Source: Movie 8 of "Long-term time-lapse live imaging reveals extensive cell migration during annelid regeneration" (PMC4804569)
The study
The authors immobilise adults of the small transparent freshwater annelid Pristina leidyi with tetrodotoxin, mount them in agarose surrounded by halocarbon oil, and film them for long periods after cutting off the anterior or posterior end. They follow growth of the new tissue and the behaviour of individual cells.

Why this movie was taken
It is one of the high-resolution recordings of a worm cut posteriorly (around segment 14). Unlabelled, transmitted-light DIC on a compound microscope; no fluorescent marker or genetic modification. Single panel, lateral view: anterior left, cut posterior end right; ventral appears to be down. Green and magenta arrowheads were added by the authors to point out individual cells. Stacks were taken every 2 min; the printed clock runs from about 2 h to 8 h (181 frames). Whether the clock counts from amputation or from the start of recording is not stated. Scale bar appears to read 50 µm.

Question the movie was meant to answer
Do individual cells inside the body change position in the first hours after posterior amputation, and if so where, in what direction and how?

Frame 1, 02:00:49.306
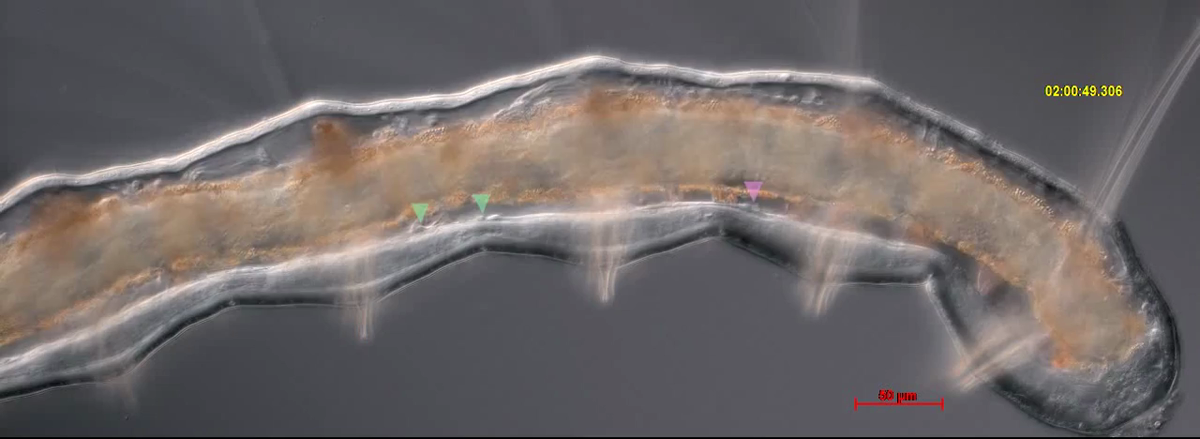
This is the rear of a small oligochaete that can rebuild its tail after amputation. The gut, a wide pigmented tube, runs the length of the body inside a fluid-filled coelom, its granular outer coat probably chloragogen tissue, which stores and processes metabolites. Outside lies the body wall of epidermis, muscle and thin cuticle, with repeated chaetal bundles marking the segments. The pale ventral strip includes the nerve cord, although DIC does not separate it clearly from the body wall here.

Tetrodotoxin blocks voltage-gated sodium channels, silencing most movement so that single cells can be followed. In other oligochaetes, neoblasts sit on the septa along the ventral nerve cord and, after a cut, migrate to the wound and join the blastema (PMC3353931), while coelomocytes move through the body cavity. The experiment asks whether cells here relocate too.

The stump now looks early in repair: its end is rounded and apparently sealed, the gut reaches almost to the tip, and only a thin granular cap lies beyond it, with no obvious blastema. The marked cells sit in the narrow space between gut and ventral body wall, well anterior to the wound, two within one segment and the third about one segment closer to the cut. In a companion close-up of this recording the authors call such cells neoblast-like sliders on the dorsal surface of the nerve cord; that identity rests on position and behaviour, not on a marker. One frame cannot show whether they are migrating.

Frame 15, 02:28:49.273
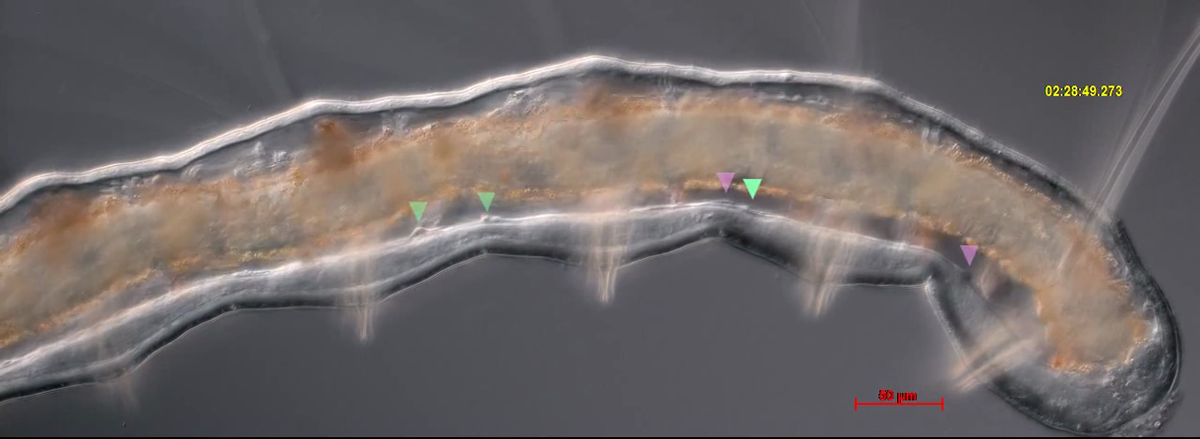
Some cells inside the body do change position, and so far the clear travellers are heading away from the wound. The tracked cell between gut and ventral body wall advances fairly steadily toward the head, covering roughly 15 µm in 28 min (about 0.5 µm/min), while the neighbouring body wall and chaetae stay put. That pace would suit active crawling. The gut shifts only briefly and returns, so simple drag by gut movement is a poor explanation for this sustained drift, though coelomic flow is not excluded.

A second cell, marked from 02:04 in the coelomic space near the stump, moves toward the gut and slightly forward, mostly by 02:10, then nearly stalls. The two anterior cells barely move. A newly marked cell lies just behind the first traveller; its direction is not yet known.

The two arrowhead types distinguish direction of travel in the authors' own annotation, one for headward and one for rearward movement. They class both as the same neoblast-like slider cells on the nerve cord, so a headward direction does not by itself single out a different, patrolling cell type. No molecular marker confirms what either group is.

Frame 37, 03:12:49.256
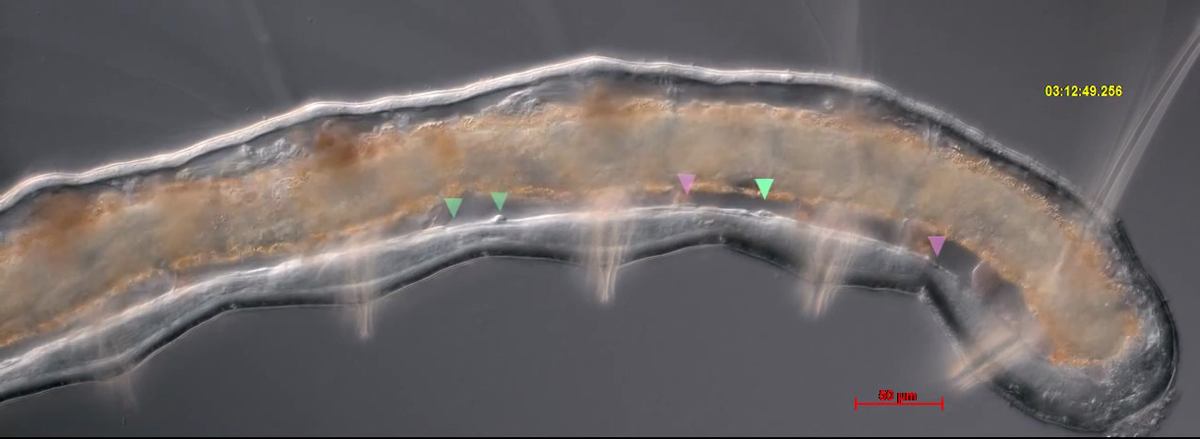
Cells now travel both ways through the space between gut and ventral body wall, so the earlier forward-only picture was incomplete. The more anterior of the two head-side cells stays put until about 02:42, then moves some 20 µm toward the wound in 30 min (roughly 0.65 µm/min), closing on its neighbour, which gains only about 7 µm. The first traveller meanwhile keeps heading forward at about 0.5 µm/min, while the cell behind it edges rearward, mostly early, then almost stalls.

Near the stump, the forward-moving cell resumes its advance, covering nearly 20 µm, and a briefly marked cell creeps rearward toward it; its marker is gone by 02:58, so its fate is unclear.

Opposite directions and independent starts beside stationary chaetae argue against coelomic flow or gut drag, and fit active crawling. A wound signal might guide the rearward cells, but forward traffic shows it does not direct every cell. The stump still shows no obvious blastema.

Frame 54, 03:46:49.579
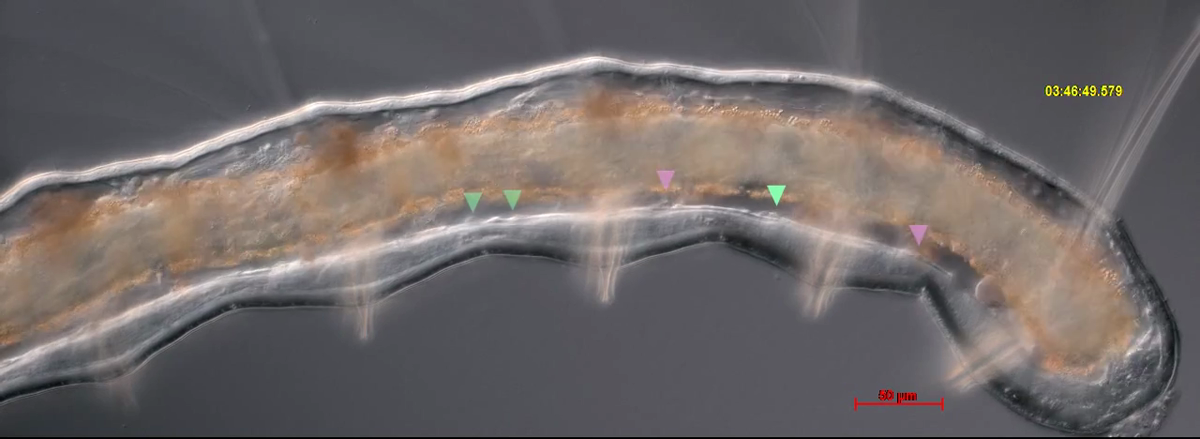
The cells keep to the two opposing routes, but they slow down and move in bouts, as crawling cells often do when they pause to re-form adhesions. The more anterior head-side cell covers about 7 µm toward the wound by 03:24, then only a few more by 03:46. Its neighbour advances until about 03:34, then stops or slips back slightly. The first traveller makes most of its roughly 12 µm of headward progress between 03:24 and 03:40, while the cell behind it creeps about 7 µm rearward, so the two move further apart. The forward-moving cell near the stump waits until about 03:20, then gains about 12 µm along the gut.

At 03:46 the rear gut swings ventrally within a single two-minute interval, opening the dorsal coelom and narrowing the ventral space, possibly through residual gut contraction. So abrupt a change is not the slow shift expected of growth. The more anterior marked cells hardly move with it, which further weakens passive drag as the explanation for their travel. The stump tissue shows no clear growth.

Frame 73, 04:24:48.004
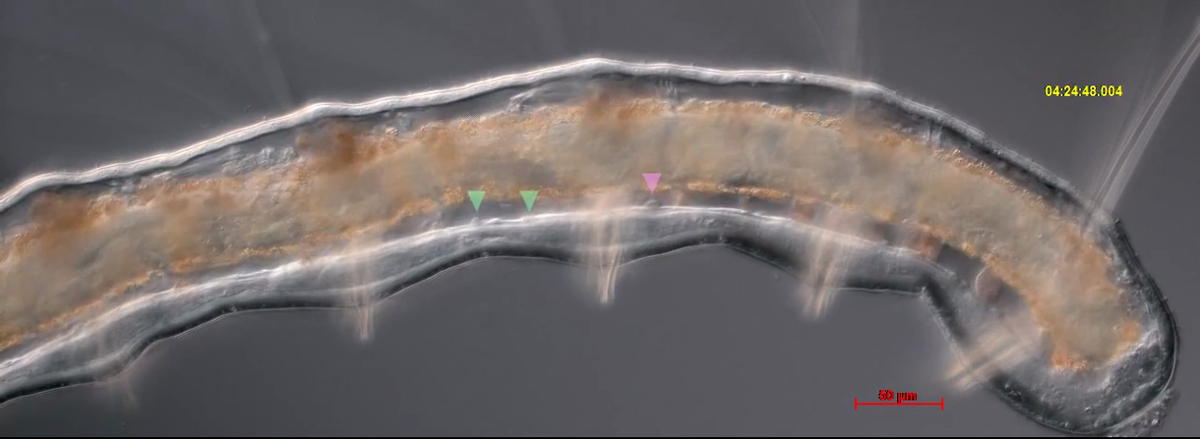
The rearward and headward routes both remain active, with three marked cells still travelling before two markers are lost. The second head-side cell resumes its move toward the wound, gaining about 9 µm, mostly by 04:02. Its anterior neighbour stays almost still until a shift of only 2-3 µm after 04:12, so the gap between them reopens. Between 03:52 and 04:10 the first traveller advances about 7 µm headward, then stalls. The cell behind it makes a short, quicker step rearward, 5-6 µm between 03:50 and 03:54, and then its marker disappears, so its later movement is unknown. The forward-moving cell near the stump lost its marker earlier, by 03:48. This independent stop-and-go movement fits crawling, most likely along the dorsal surface of the nerve cord, where the marked cells lie, though adhesion cannot be seen directly.

The gut swings back dorsally almost at once, by 03:48, reopening the ventral coelom, and its end narrows, probably through muscle contraction or redistribution of its contents. A rounded cell-like body beneath the rear gut stays in place, so nearness to the wound alone does not ensure movement. No blastema is evident.

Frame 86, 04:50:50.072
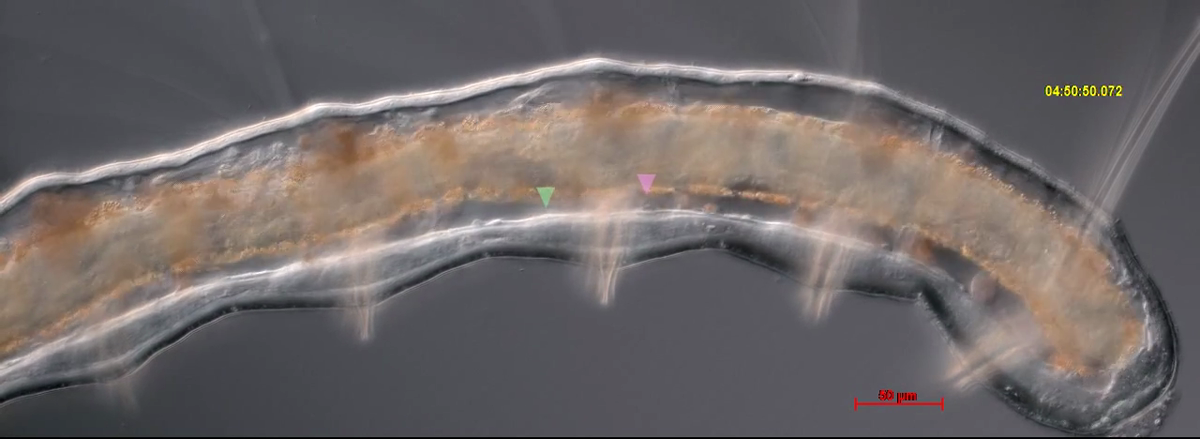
An unmarked rounded body now outpaces the tracked cells on its way toward the wound. It comes into view at 04:26 in the ventral coelom, about one segment ahead of the rear, runs some 25 µm rearward by 04:32 (near 4 µm/min), and halts beside a pigmented strand crossing the coelom, where it is hard to follow after 04:40. Its round, free-standing shape and speed suggest a loose coelomocyte, crawling or carried by fluid. Another small pigmented body appears near the nerve cord at 04:50.

The marked cells meanwhile move slowly on opposing routes. The second head-side cell makes another bout toward the wound, gaining about 10 µm: it barely moves until 04:28, covers most of the distance by 04:42 near 0.6 µm/min, then slows. The first traveller stays put until about 04:40, then resumes headward, but by only 3-4 µm. Such independent starts beside stationary chaetae, with the tracked cells holding still while the loose body passes rearward of them, argue against a current that sweeps everything along. The anterior head-side cell hardly moves before its marker disappears by 04:46, leaving its later behaviour unknown.

The rounded body beneath the rear gut remains in place, and the stump shows no clear growth.

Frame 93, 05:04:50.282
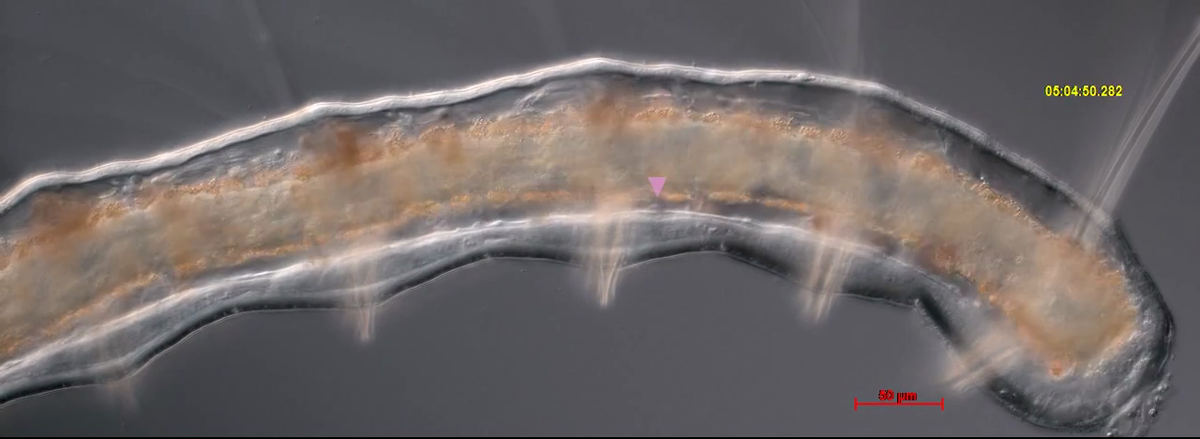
The two remaining tracked cells now drift the same way, toward the wound, so the convergence noted earlier has ended. The second head-side cell gains about 4-5 µm by 05:02 in small steps, and the first traveller, until now headward, reverses and creeps about 6 µm rearward (roughly 0.4 µm/min). The same low mound on the nerve cord stays beneath its marker throughout, so one cell has changed direction; direction is therefore not a fixed property of each cell, as expected of a crawler that repolarises. Parallel drift also weakens the earlier case against a shared influence: slight gut movement or coelomic flow could contribute, although the chaetae stay still and most of the drift precedes the gut's large shift.

From about 05:02 the rear gut widens and swings ventrally, probably through muscle relaxation or contents pushed backward. It closes the ventral coelom near the stump and hides the rounded body, which had held its place until then. A small pigmented body becomes distinct under the ventral edge of the gut's end at 05:04. The second head-side cell's marker is gone at 05:04, leaving its fate unknown. The stump shows no clear growth.

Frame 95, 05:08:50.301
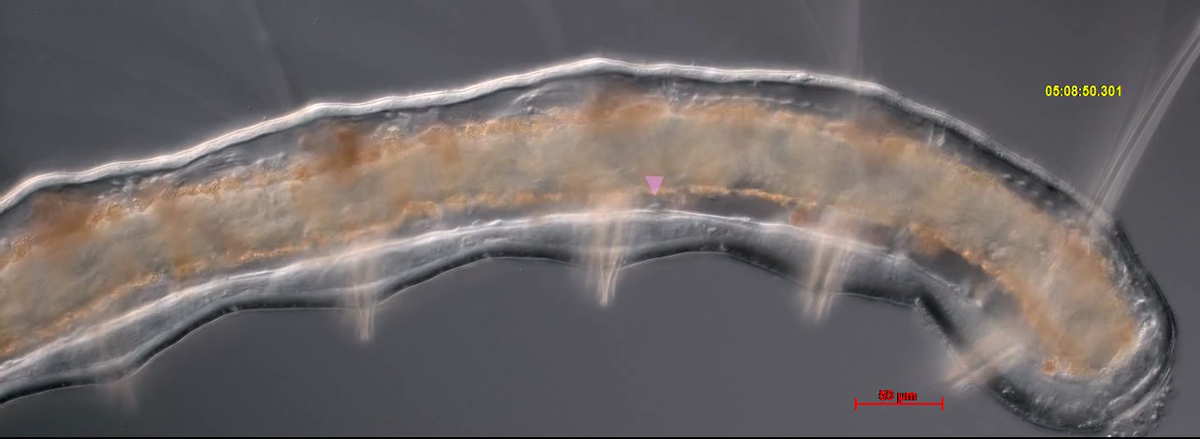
The rear gut swings back dorsally, undoing the previous shift, while the remaining tracked cell barely moves. Most of the lift occurs by 05:06, and the ventral coelom reopens near the stump and along the segment ahead of it as the dorsal space narrows. A reversal within minutes suits residual gut-muscle activity or shifting contents better than growth.

The first traveller stays put until 05:06, then shifts only 1-2 µm headward, too little to call a return to its old direction. As the gut rises, its low mound remains on the nerve cord, so it is probably anchored there rather than to the gut, which weakens gut drag as the cause of its earlier rearward creep.

The smooth rounded body that had sat beneath the rear gut does not come back into clear view as the coelom reopens: small irregular bright bodies and a blurred patch lie in its place. The gut swing may have dislodged it or moved it out of focus. The pigmented body under the gut's end is still there. Several small bodies appear in the dorsal coelom at 05:08, possibly coelomocytes moved by displaced fluid or simply brought into focus. The stump shows no clear growth.

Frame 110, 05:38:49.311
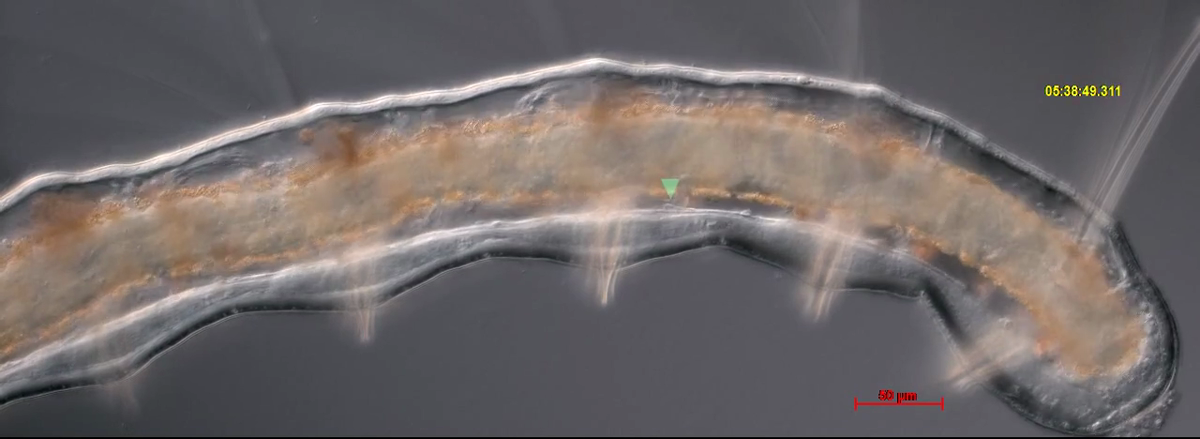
The former headward traveller is now moving toward the wound, after about ten minutes of near rest. It shifts only a micrometre or two up to 05:20, and from 05:22 to 05:28 it carries no marker. In the close-up view the same low, rounded mound stays on the nerve cord through this gap, and the rearward arrowhead that appears at 05:30 sits on it, so this is one cell relabelled after reversing. It lies some 3-4 µm closer to the stump than when last marked and gains about 3 µm more by 05:38 (roughly 0.4 µm/min). The gut stays largely raised and the chaetae do not move, so this small step is not explained by a large gut swing; slow crawling after repolarisation is likely.

The dorsal bodies noted at 05:08 may not be coelomocytes: a regularly spaced row recurs in the dorsal coelom, clear at 05:26 and 05:30 to 05:34 and fainter at 05:38, possibly the pulsing dorsal vessel caught at several positions during one stack. The pigmented body beneath the gut's end has shifted headward along the gut's ventral edge, by roughly 15 µm. The smooth rounded body does not reappear. The stump shows no clear growth.

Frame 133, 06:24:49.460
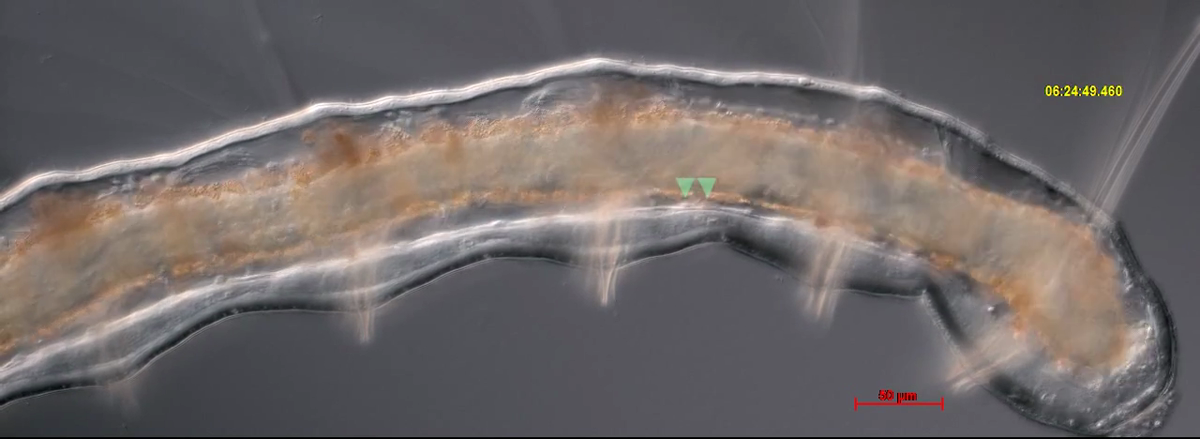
Cells on the nerve cord still move toward the wound, but in short bouts that stop well ahead of the stump. The marked cell gains about 1 µm by 05:46, speeds up to roughly 0.5-0.6 µm/min until 05:54, and has almost stopped by 06:00, some 8 µm nearer the cut. It then stays put while the chaetae hold still, which fits intermittent crawling. A second cell of the same arrowhead type is marked from 06:14, only about 8 µm ahead of the first; it pulls away by another 5 µm up to 06:20, then rests. The two begin so close together that their profiles cannot be told apart, so whether the second passed the first, was lying beside it or came from its division is unknown.

At 06:24 the rear gut abruptly broadens and blunts, bulging dorsally near its end while sinking ventrally just ahead, probably through muscle shortening or contents pushed backward. The marked cells scarcely respond, so they are poorly coupled to it.

The dorsal row recurs from 05:46 to 06:16 with regular spacing, more like a repeatedly sampled moving vessel than loose coelomocytes. The pigmented body continues headward along the underside of the gut. No blastema is evident.

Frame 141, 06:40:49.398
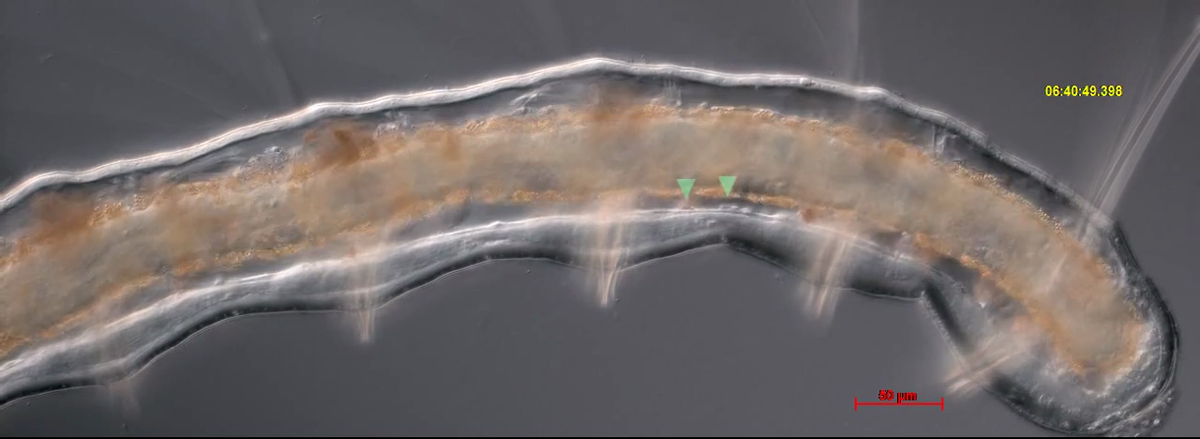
The cell nearer the wound makes another crawling bout toward the cut while its neighbour stays behind, so the two are regulated separately. The leading cell rests until about 06:26, covers some 9 µm by 06:34 (roughly 1 µm/min, faster than most earlier bouts), then adds about 2 µm and stops by 06:38. The neighbour, only about 12 µm behind at the start, shows no net displacement. A shared current or gut drag should have carried both, and the advance follows after the gut has largely settled, so active crawling remains the better explanation.

The rear gut has already lifted dorsally by 06:26, reopening the ventral coelom and undoing the previous bulge, probably through muscle activity or shifting contents. A strand across the dorsal coelom, possibly a septum, straightens and shortens as the gut approaches the body wall.

Under the rear gut the pigmented body persists in soft focus throughout, while a separate ring-like body shows just ahead of it at 06:30 and 06:38 only, possibly a loose coelomic cell crossing focus. The stump shows no clear growth.

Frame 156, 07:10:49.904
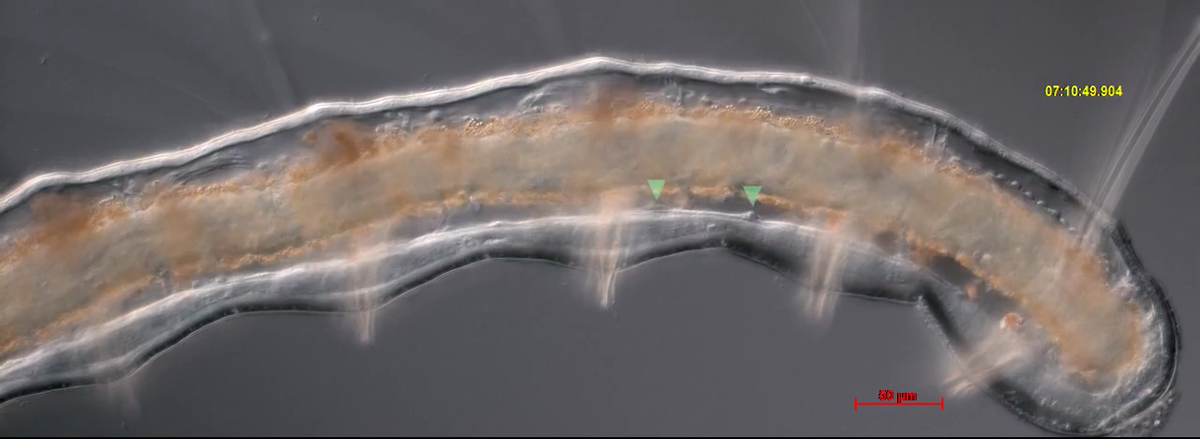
The follower catches the leader, as two cells travel the same route along the nerve cord toward the cut at different speeds. The trailing cell hardly moves until 06:44, then covers about 22 µm by 06:56 (near 1.8 µm/min), while the leader gains only about 7 µm. By 06:58 the two markers overlap and the cell profiles below them merge into one raised mound, again more like separately timed crawling than shared flow, especially as gut and chaetae hold nearly still.

Only one marker remains from 07:00, on that mound, so it could be either cell; it rests there until 07:10. Meanwhile another cell is marked at 07:08, about 65 µm behind, and has already run some 13 µm toward it by 07:10 (over 6 µm/min, the fastest step so far).

The pigmented body under the rear gut, blurred until now, comes into sharp view at 06:56 and barely shifts after 07:00. Since 05:04 it seems to have travelled some 40 µm headward along the gut, opposite to the marked cells. Its knobbly pale rim, with bright cells beside it, suggests a shed chloragogen-like cell, perhaps with coelomocytes attached. The stump shows no clear growth.

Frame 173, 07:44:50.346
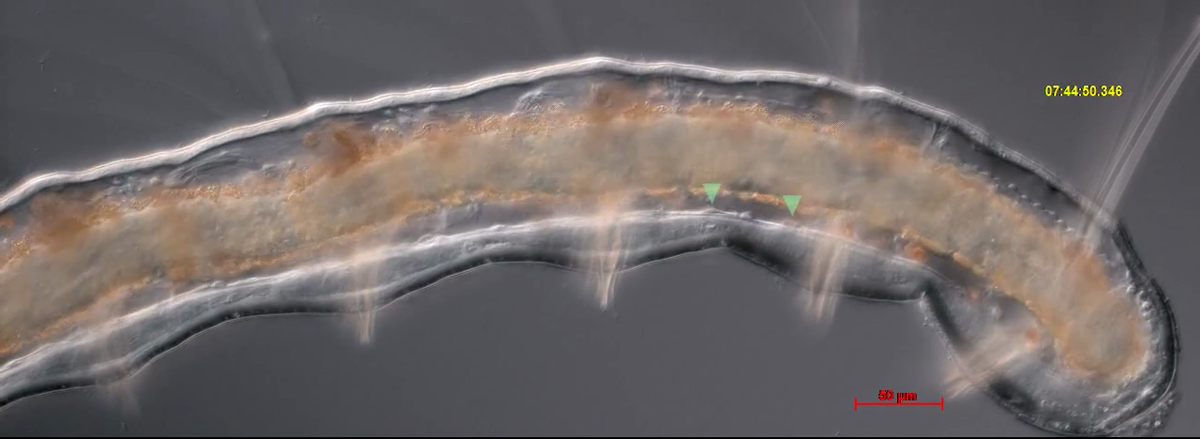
A succession of cells is now using the same route along the nerve cord toward the cut. The cell first marked at 07:08 covers about 45 µm between 07:10 and 07:22, averaging near 4 µm/min, then only about 8 µm by 07:28. The leader gains roughly 15 µm over those 18 min, so their gap falls from about 53 to 16 µm. The runner's profile is drawn out thin along the cord while it moves, which fits active crawling, and the unequal speeds argue against uniform flow.

A third cell, marked by 07:28 near the second's starting place, waits until after 07:32, then moves about 17 µm by 07:38 and slows. One of the two front markers is gone by 07:32, but the second cell does not vanish: a raised mound stays where it stopped, at almost the same stretch of cord where the earlier pair had rested. The remaining front marker slips back about 7 µm at 07:32, then advances about 10 µm.

The pigmented body shifts rearward and ventrally, mainly between 07:22 and 07:28, and its knobbly rim is no longer visible, through cell detachment or defocus. A bright granular body, possibly a coelomocyte, appears intermittently ahead of it. No blastema is evident.

